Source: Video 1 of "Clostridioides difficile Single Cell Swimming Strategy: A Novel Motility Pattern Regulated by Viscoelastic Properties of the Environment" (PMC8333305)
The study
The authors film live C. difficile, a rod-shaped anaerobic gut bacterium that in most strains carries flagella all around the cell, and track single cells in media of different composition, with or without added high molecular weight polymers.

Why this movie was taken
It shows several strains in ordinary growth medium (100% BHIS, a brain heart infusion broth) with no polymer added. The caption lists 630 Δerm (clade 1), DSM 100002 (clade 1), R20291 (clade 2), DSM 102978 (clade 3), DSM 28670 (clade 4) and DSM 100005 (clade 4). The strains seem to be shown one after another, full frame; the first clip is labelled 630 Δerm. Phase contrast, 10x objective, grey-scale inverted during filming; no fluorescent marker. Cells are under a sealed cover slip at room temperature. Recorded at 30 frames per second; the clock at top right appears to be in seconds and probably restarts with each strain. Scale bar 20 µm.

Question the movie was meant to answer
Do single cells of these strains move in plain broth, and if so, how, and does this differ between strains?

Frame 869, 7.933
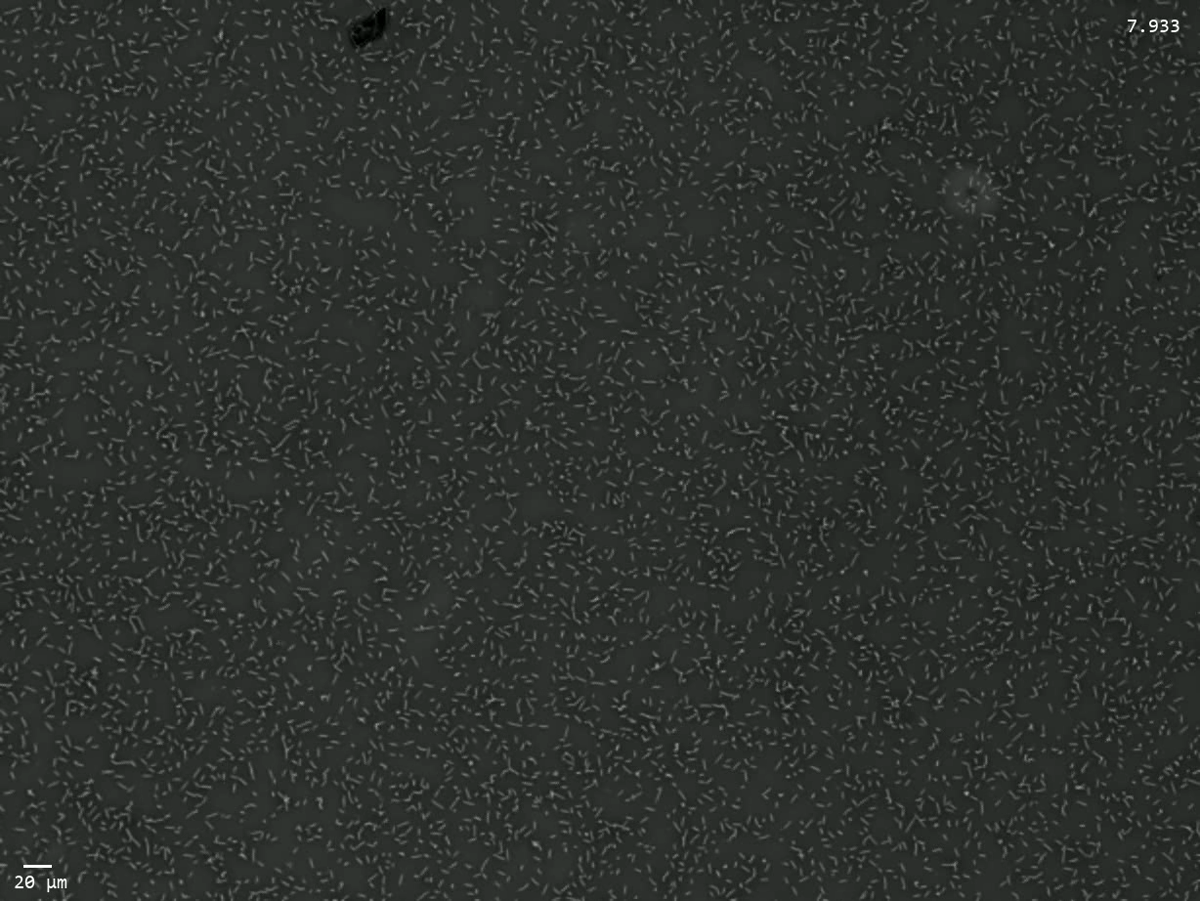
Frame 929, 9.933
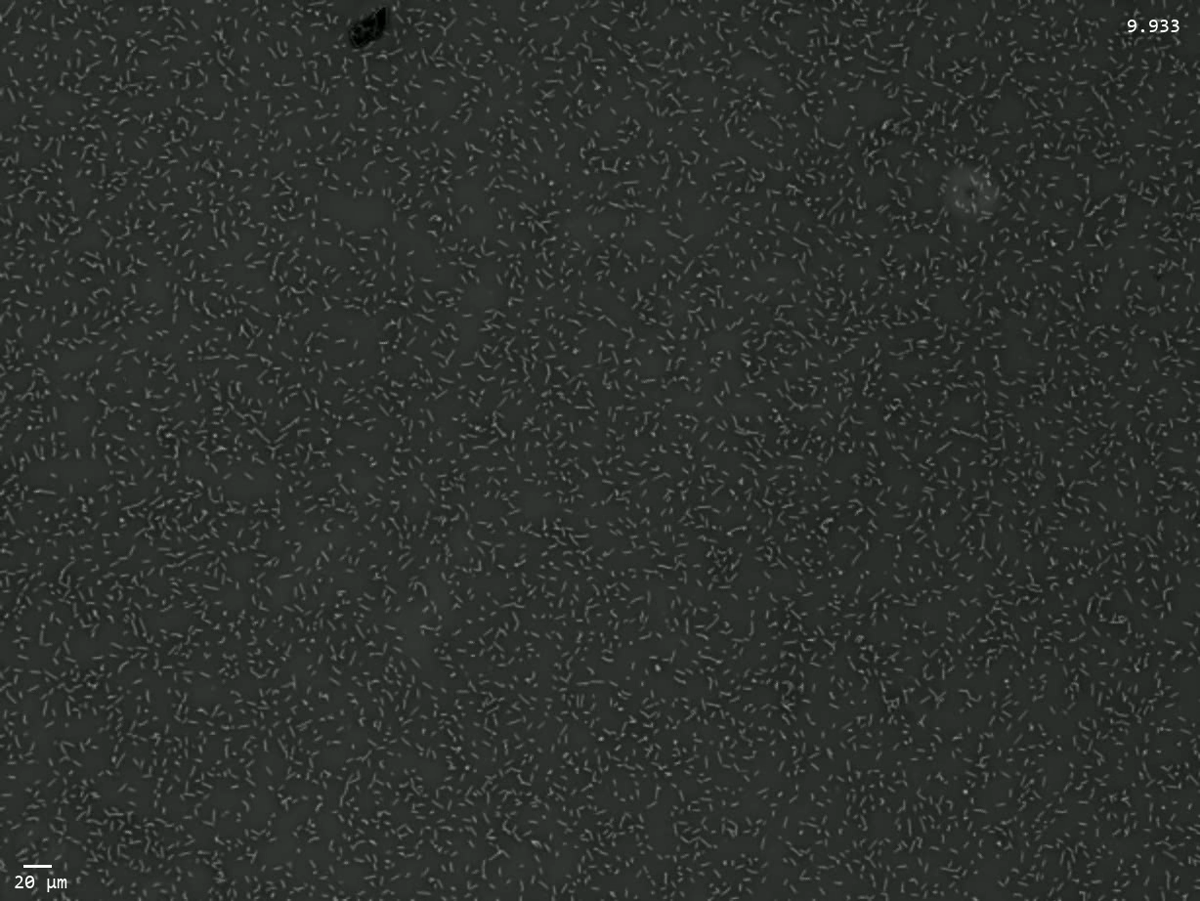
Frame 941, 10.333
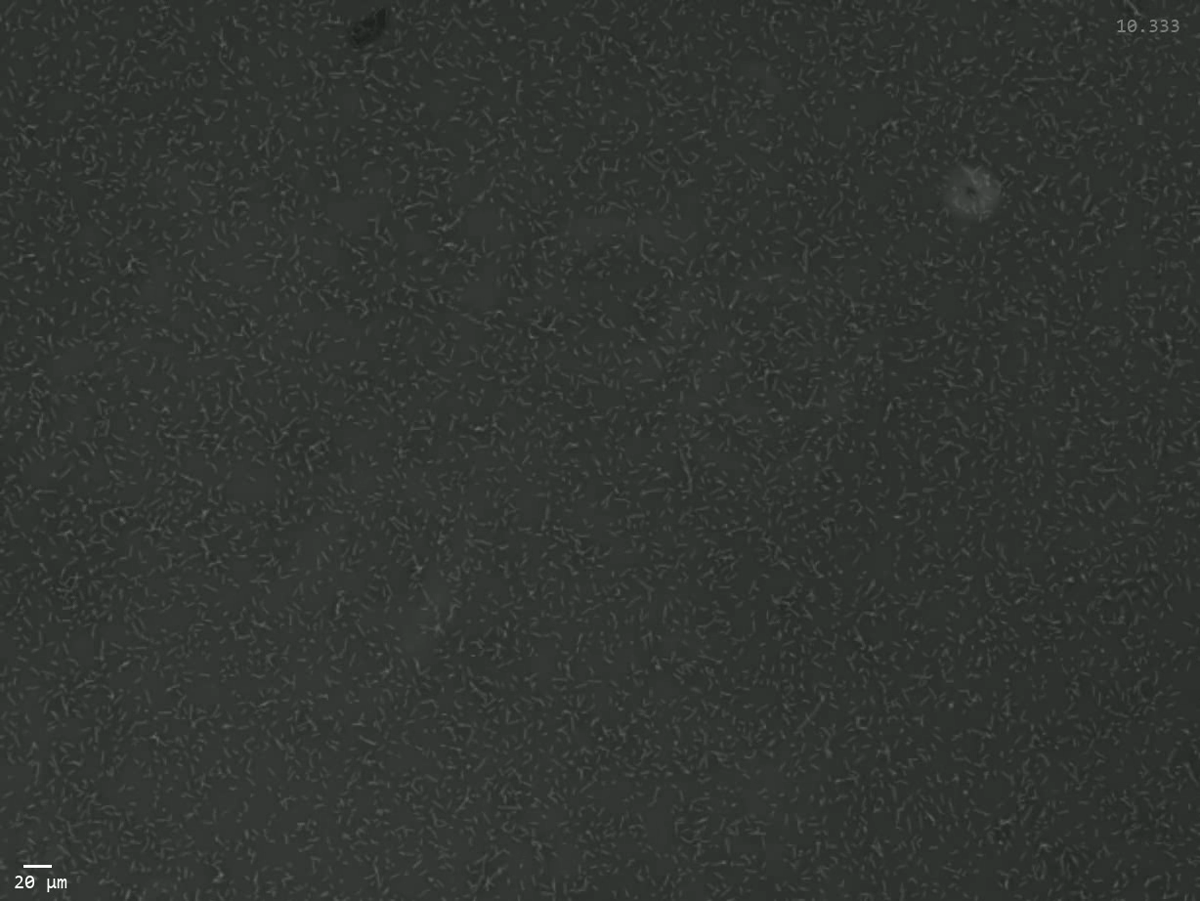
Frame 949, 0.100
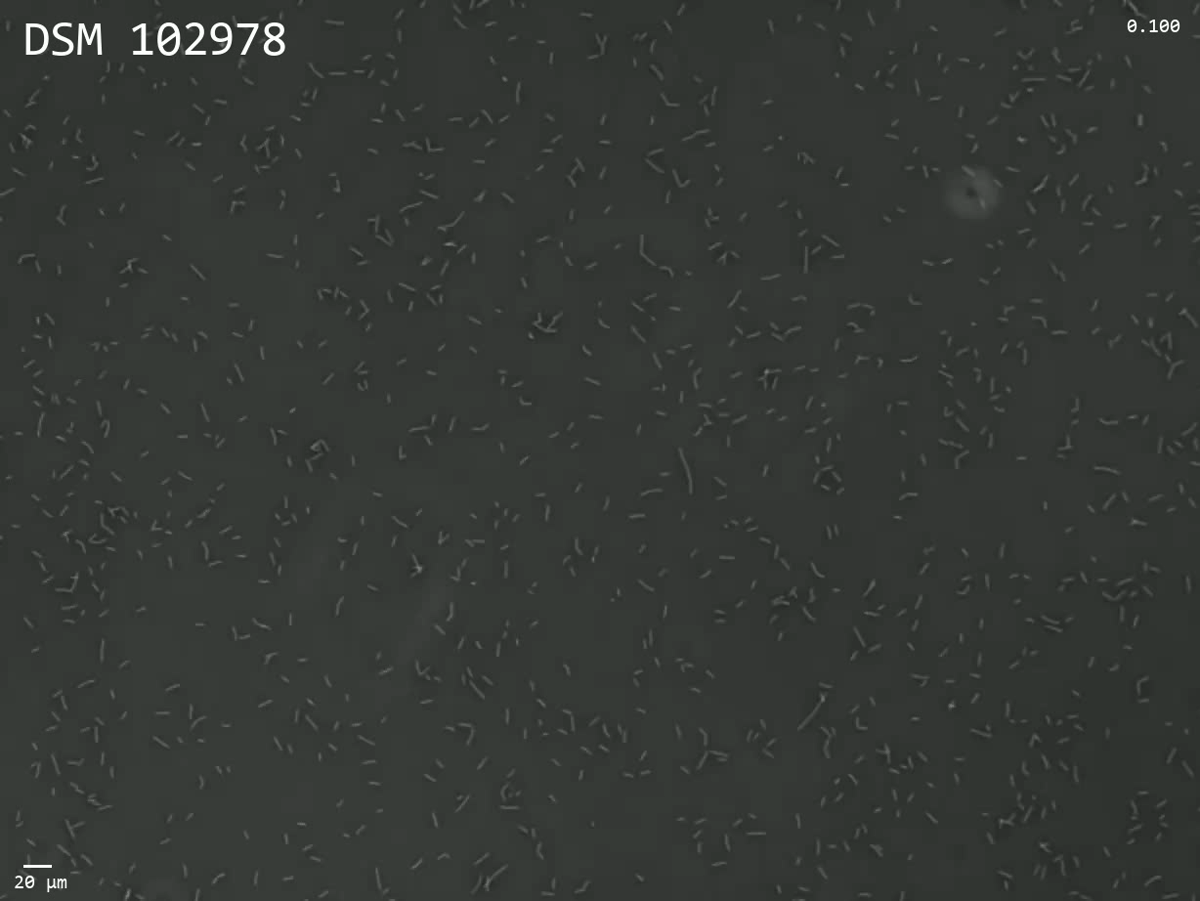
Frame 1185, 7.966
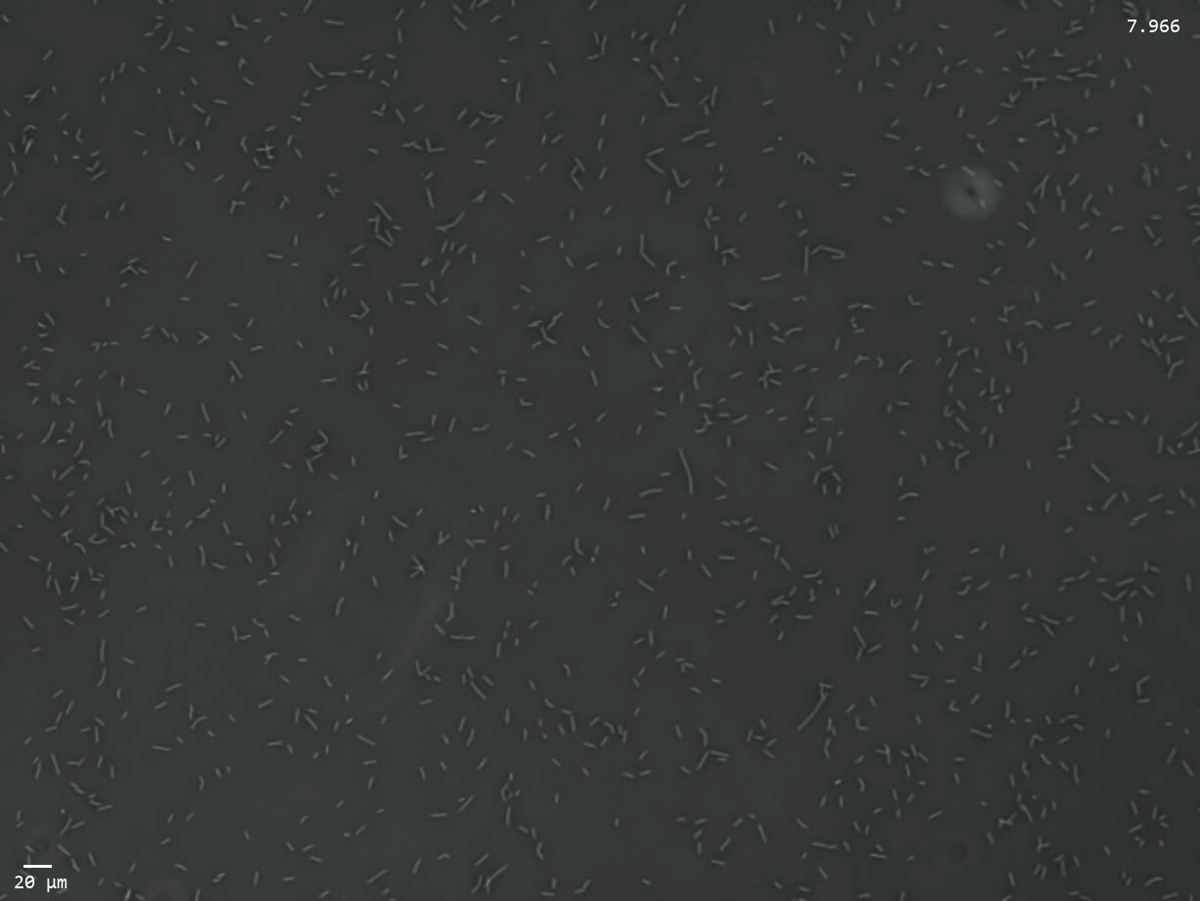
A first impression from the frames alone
Rods spin steadily on the spot without travelling. Tracks described in the notes show loose rods turning mostly in one sense through one or more revolutions, at up to over 100 degrees per second, while their centres shift only about 2 µm. Thermal turning should be about 60-80 degrees with reversals. Stationary neighbours in DSM 102978 rule out a swirl of the fluid. Inference: flagella are running but their forces largely cancel as thrust. A peritrichous cell that makes torque without a pushing bundle in ordinary broth is not explained by the background.

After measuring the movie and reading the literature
C. difficile rods spin steadily without travelling
In plain broth, a minority of loose C. difficile cells (27 of 162 in one strain, 67 of 887 over six) make at least one full turn in ten seconds, mostly one way and about their own middles, while hardly travelling; the source paper describes such cells only as jittering back and forth.

No movie here shows dead, paralysed or flagella-free cells, and no filament is visible, so what follows establishes a movement and only infers its cause.

C. difficile in plain broth is described by its authors as moving rapidly back and forth and getting nowhere. Following body angle shows that a minority of loose cells also spin. In DSM 102978, 335 of 497 tracked rods are fixed and 162 loose. Of the loose rods, 63 turn more than half a circle in ten seconds and 27 more than a full circle; rotational diffusion predicts none beyond a circle. R20291 gives 16 of 152, and the other strains 3 of 295 to 8 of 82. The sense is steady: 49 of 50 spinners in DSM 102978 keep it between clip halves, although the rate varies. Five spinners were confirmed by eye.

The cells turn about a point near their middle and their centres wander by about 3 µm. This excludes a rigid pole tether and makes a short tether unlikely. Neighbouring spins are uncorrelated, and fixed cells lie close by in DSM 102978, so fluid swirl is unlikely there.

The spin recurs at 0.4% PVP (14 of 179) and 2.5 mg/ml mucin (16 of 221), and is rare at 2% PVP (4 of 326), where some R20291 and DSM 102978 cells swim. Higher viscosity may contribute to that fall.

Motor torque near glass is the likely source. Flagella at both ends, cancelling in thrust and adding in yaw, would fit, but a weak single bundle or a slack tether is not excluded. Fast axial shaking in DSM 102978 does not decide it: loose cells that do not spin shake as much, and spinners of three other strains shake little. A preferred sense appears only in R20291 and the fastest DSM 102978 cells.

The figures viewed plot centre tracks only and the text never mentions spin; Figures 2 and 4 and later supplementary pages were not viewed as images. The paper's account is frequent motor switching. Steady spin sits badly with that, but its turnaround count comes from 630 Δerm, where spinning is rare. Campylobacter is a partial precedent for opposed flagella aided by viscosity. No report of free on-the-spot spin in C. difficile was found; Courson 2019 could not be opened.

The deciding test is labelled flagella, a motor-dead mutant and known distance to the wall.

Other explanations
1. Thermal rotation: predicts 0 of 162 over 360° in 102978; 27 seen. About 0.02 for the spinners. It may still account for many loose cells with small turns.
2. Fluid swirl: fixed neighbours, opposite-sense spinners within 16 µm, no neighbour spin correlation (few pairs, 25 and 30 within 20 µm in 102978 and R20291). About 0.03. The 630 Δerm clip drifts about 11 µm in 10 s and is weak evidence; R20291 has only 10 'fixed' rods and these also wander, so the fixed-neighbour argument holds for 102978, not R20291.
3. Tethered-cell rotation by one flagellum stuck to glass: a classic cause of spin in place. A rigid pole tether is excluded by the central pivot; a short mid-cell tether is disfavoured by wandering centres. A long, slack or slipping tether remains. About 0.2.
4. One weak bundle rolling the body at the wall, a very tight form of known circular swimming: about 0.3; not separated from opposed ends by these data.
5. Tracking artefact: about 0.01, given the montage of five cells, fixed rods that do not spin, and 0 of 120 in DSM 100005 with 2% PVP.

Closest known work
Nearest: PMC8333305 (source, opened), the same cells described as back-and-forth jitter. Left as new: steady one-way turning about mid-cell, its counts, and its scarcity in 2% PVP.
PMC7332011 (Campylobacter with a flagellum at each pole, passages opened): opposed flagella, slow swimming when unwrapped in thin broth, more wrapping in viscous media. Differs: amphitrichous helical cell; no in-plane spin in the passages read.
PMC10098170 (same group 2023, passages opened): no match for spin or jitter.
PMC10889297 (review of C. difficile flagella, passages opened): repeats only back-and-forth runs; cites Courson 2019 (single-cell C. difficile motility), which I could not open and is the main gap.
PMC9325389 (Salmonella doublets, passages opened): no on-the-spot spin found.
PMC4438609 (E. coli circling at walls) and PMC7326100 (E. coli reversal without switching): abstracts only.

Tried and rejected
Rejected by test: off-centre pole pivot; neighbour-correlated spin; contrast difference between senses (p 0.08-0.22). Went against my reading: axial shake is as large in non-spinning loose cells and small in three strains' spinners; sense bias is not general; spin rate only loosely kept (r=0.35); spin rare in 630 Δerm (3 of 295). Axial shake is aliased at 0.133 s and may include body wobble. Thermal estimates subtract 1.2 µm from length for blur, an assumption. Not run: Video_9, labelled filaments, dead controls, depth. An early tracking run timed out and was rewritten.

